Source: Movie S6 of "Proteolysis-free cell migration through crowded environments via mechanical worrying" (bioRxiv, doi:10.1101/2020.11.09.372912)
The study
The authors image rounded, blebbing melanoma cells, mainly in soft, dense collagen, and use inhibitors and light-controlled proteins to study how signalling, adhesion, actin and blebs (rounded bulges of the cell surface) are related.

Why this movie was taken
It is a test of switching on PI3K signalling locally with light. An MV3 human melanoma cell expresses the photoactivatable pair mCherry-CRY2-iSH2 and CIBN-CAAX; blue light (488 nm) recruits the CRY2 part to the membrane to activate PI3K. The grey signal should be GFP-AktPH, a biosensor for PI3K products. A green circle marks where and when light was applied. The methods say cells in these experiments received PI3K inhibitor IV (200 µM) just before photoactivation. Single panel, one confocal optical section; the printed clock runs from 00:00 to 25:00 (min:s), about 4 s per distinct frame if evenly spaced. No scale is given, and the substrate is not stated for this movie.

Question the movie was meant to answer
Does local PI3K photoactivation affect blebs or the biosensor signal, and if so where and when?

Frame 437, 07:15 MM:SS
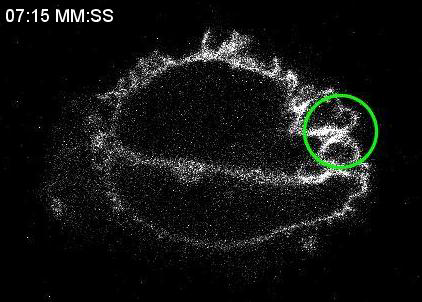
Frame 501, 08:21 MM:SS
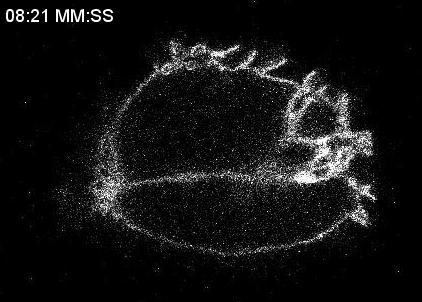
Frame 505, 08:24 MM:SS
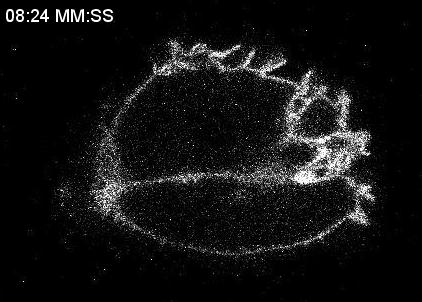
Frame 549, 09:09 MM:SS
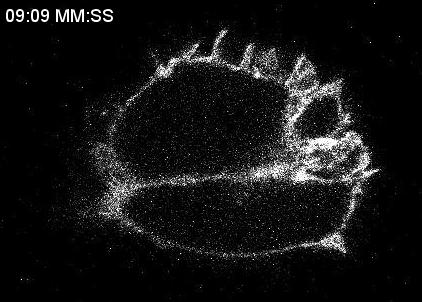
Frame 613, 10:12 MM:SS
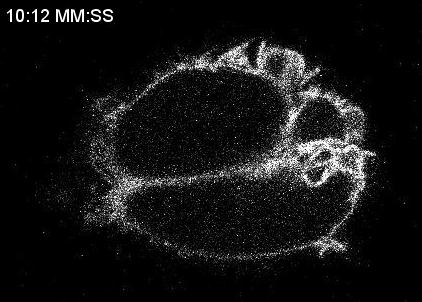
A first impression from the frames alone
The cell surface changes from round blebs to thin spikes, sheets and thick straight bands, then back to blebs. Seen: the surface carries mostly hollow rings before light. Thin upright projections line the unlit upper surface by 07:09-07:51 and 08:21-09:18. The lit flank then forms thick straight bands and spikes (10:42-12:39). Rounded blebs predominate again by about 14:18-15:09. The episode outlasts the light circle and roughly matches the period when biosensor is depleted from the interior. Known: PI3K products can promote Rac- and Arp2/3-driven ruffles and sheets in other cells. Inference: local PI3K activation may have pushed the cell past a bleb-promoting range into actin-supported ruffling, including on unlit membrane. Alternatives are folds left by incomplete bleb retraction, blebs cut edge-on, or a change of optical section. The onset before 08:21 argues against the abrupt 08:21 jump as the sole cause.

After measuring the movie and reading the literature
Light-activated cell briefly trades blebs for ruffle-like spikes
In one movie of one melanoma cell (or touching pair), round bulges became scarce and thin spikes and moving sheets appeared, partly on membrane outside the lit circle, during light meant to switch on PI3K; the spikes vanished about five minutes after the light went off, but round bulges came back only in part.

What cannot be tested comes first: there is one movie of one cell or touching pair, and no light-only control, actin label, membrane marker or volume. The shape change is seen; its cause and composition are not tested.

The cell starts rimmed by round blebs. Light is on at the right flank from 02:00 to 08:18. In shuffled, untimed crops of the surface outside the circle, straight free-ended projections were present in 0 of 12 frames before light, 10 of 12 late in illumination, 8 of 12 in the next four minutes and 0 of 12 from 14 min. An automatic spike count peaks in the same period but overlaps early and late values at some thresholds. Bars open into fans and close again, as a thin sheet does when it turns.

Closed blebs fall from about 14 to about 3 per frame and return to 6-7. Sector counts make this less tidy. On the unlit upper surface they fall from 3.7 to 1.1 by 3.5-5 min, before spikes, and stay at 1 or fewer to the end; on the right they largely return; on the left they dwindle as the image dims and blurs. Some large blebs form throughout. 'Then back to blebs' therefore holds best for the right flank.

Focus matters. A refocus or restart at 08:18-08:21 sharpens the later spikes and exaggerates biosensor depletion, and left-side bleb loss is unreliable. But blurring early frames far beyond the movie's own blur leaves two thirds of the upper blebs, and spikes begin at 05:42, so focus alone is unlikely. A sharp drift in depth is not excluded.

The best explanation is ruffling driven by PI3K activity that spread beyond the circle. Interior biosensor falls before bleb number and recovers after light-off. Against it, upper membrane brightness did not rise, and biosensor and bleb number correlate poorly over the whole movie. Some bars may be folds or apposed bleb walls, as in an unstimulated cell.

The nearest opened work shows light-made PIP3 inducing filopodia and lamellipodia in neurons; PA-Rac1 does something similar locally on melanoma leader blebs. The source paper reports bleb size only; Fig. S8 shows one small unlabelled spike and omits the spiked stage. What remains new is this change in one many-blebbed melanoma cell. It raises, but cannot establish, that strong PI3K activation alters protrusion type as well as bleb size. More cells, an actin label and recruitment-dead CRY2 would decide.

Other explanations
1. Focus or section change as sole cause: about 0.12. For: 08:18-08:21 jump (frame correlation 0.725 against about 0.97), interior 13.9 to 10.3 and bottom membrane 6.4 to 5.1 px at the jump, so a refocus or restart sharpens later spikes and exaggerates biosensor depletion; left-side signal fell 83 to 37, and scaling baseline frames to 0.6 brightness cuts the whole count 13.9 to 7.4, so left-side bleb loss cannot be trusted, and left is a third of the fall. A drift in depth with good sharpness is not excluded by any width test. Against: blurring baseline frames until the bottom membrane is 13.4 px wide still leaves 2.2 of 3.3 upper blebs, whereas the movie reaches 0.2 with width 5.6 px; upper membrane is not dim; spikes appear and sweep within continuous runs.
2. Folds or apposed walls of retracting blebs: about 0.28, likely for some bars, especially the lit flank and bars at the base of the 07:30 bleb; Movie 3 stripes support it. Spike brightness equals bare membrane (126-149 against 119-140): does not discriminate. Against: free tips, sweeping, fan opening.
3. Light damage or inhibitor effect: about 0.1. 200 uM inhibitor was given just before activation, and this movie has no control for it. Interior biosensor loss and recovery are the opposite of simple inhibition.
4. Macropinocytic cups: a subtype; lumen intensity (about 24 against 21-25 in blebs) cannot tell.

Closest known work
Nearest opened: PMC3737352. Light-switched PI3K (PHR-iSH/CIBN) in neurons: local PIP3 suffices for filopodia, lamellipodia and moving waves, with Lifeact, and PIP3 takes about 10 min to return. Same: tool type, sheets and spikes, reversal. Differs: neurons, no blebs to lose.
PMC13364714 (opened): A375M2 melanoma; PA-Rac1 at the leader-bleb tip makes tiny lamellipodial protrusions and retracts the bleb. Same: bleb to actin protrusion in melanoma. Differs: confined leader blebs, Rac1/EGFR, local.
PMC4749172 (opened): cites known switching between blebs and lamellipodia.
Titles/abstracts only: PMC8042924 (PA-Rac1 ruffles), PMC8355319 (PI3K-rich ruffles making macropinosomes). PMC3437886 (Bergert 2012) and PMC3435206 could not be opened.
Left as new: this shape change after PI3K photoactivation in a many-blebbed melanoma cell, including membrane outside the circle; 1 cell.

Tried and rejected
Opening-based spike detector: hit bare edge, rejected. Ridge-skeleton detector: weak support only, overlapping early and late values at some thresholds. Spike brightness to tell folds from sheets: no separation. Lumen brightness to tell cavity from bleb: failed through blur. Interior biosensor against bleb number: r=0.77 before 08:20 but 0.34 overall, both slow trends. Whole-section bleb count as clean evidence: weakened, since the left sector is sensitive to dimming. Median right-sector area of 269-845 px at 7-10 min is inflated by the persistent flank cavity and not used as bleb growth. Baseline scaled 1.2x also lowers the count (10.9), so the counter is threshold-sensitive. Saturation 0.3-0.7% and repeated frames (none) do not explain the change.

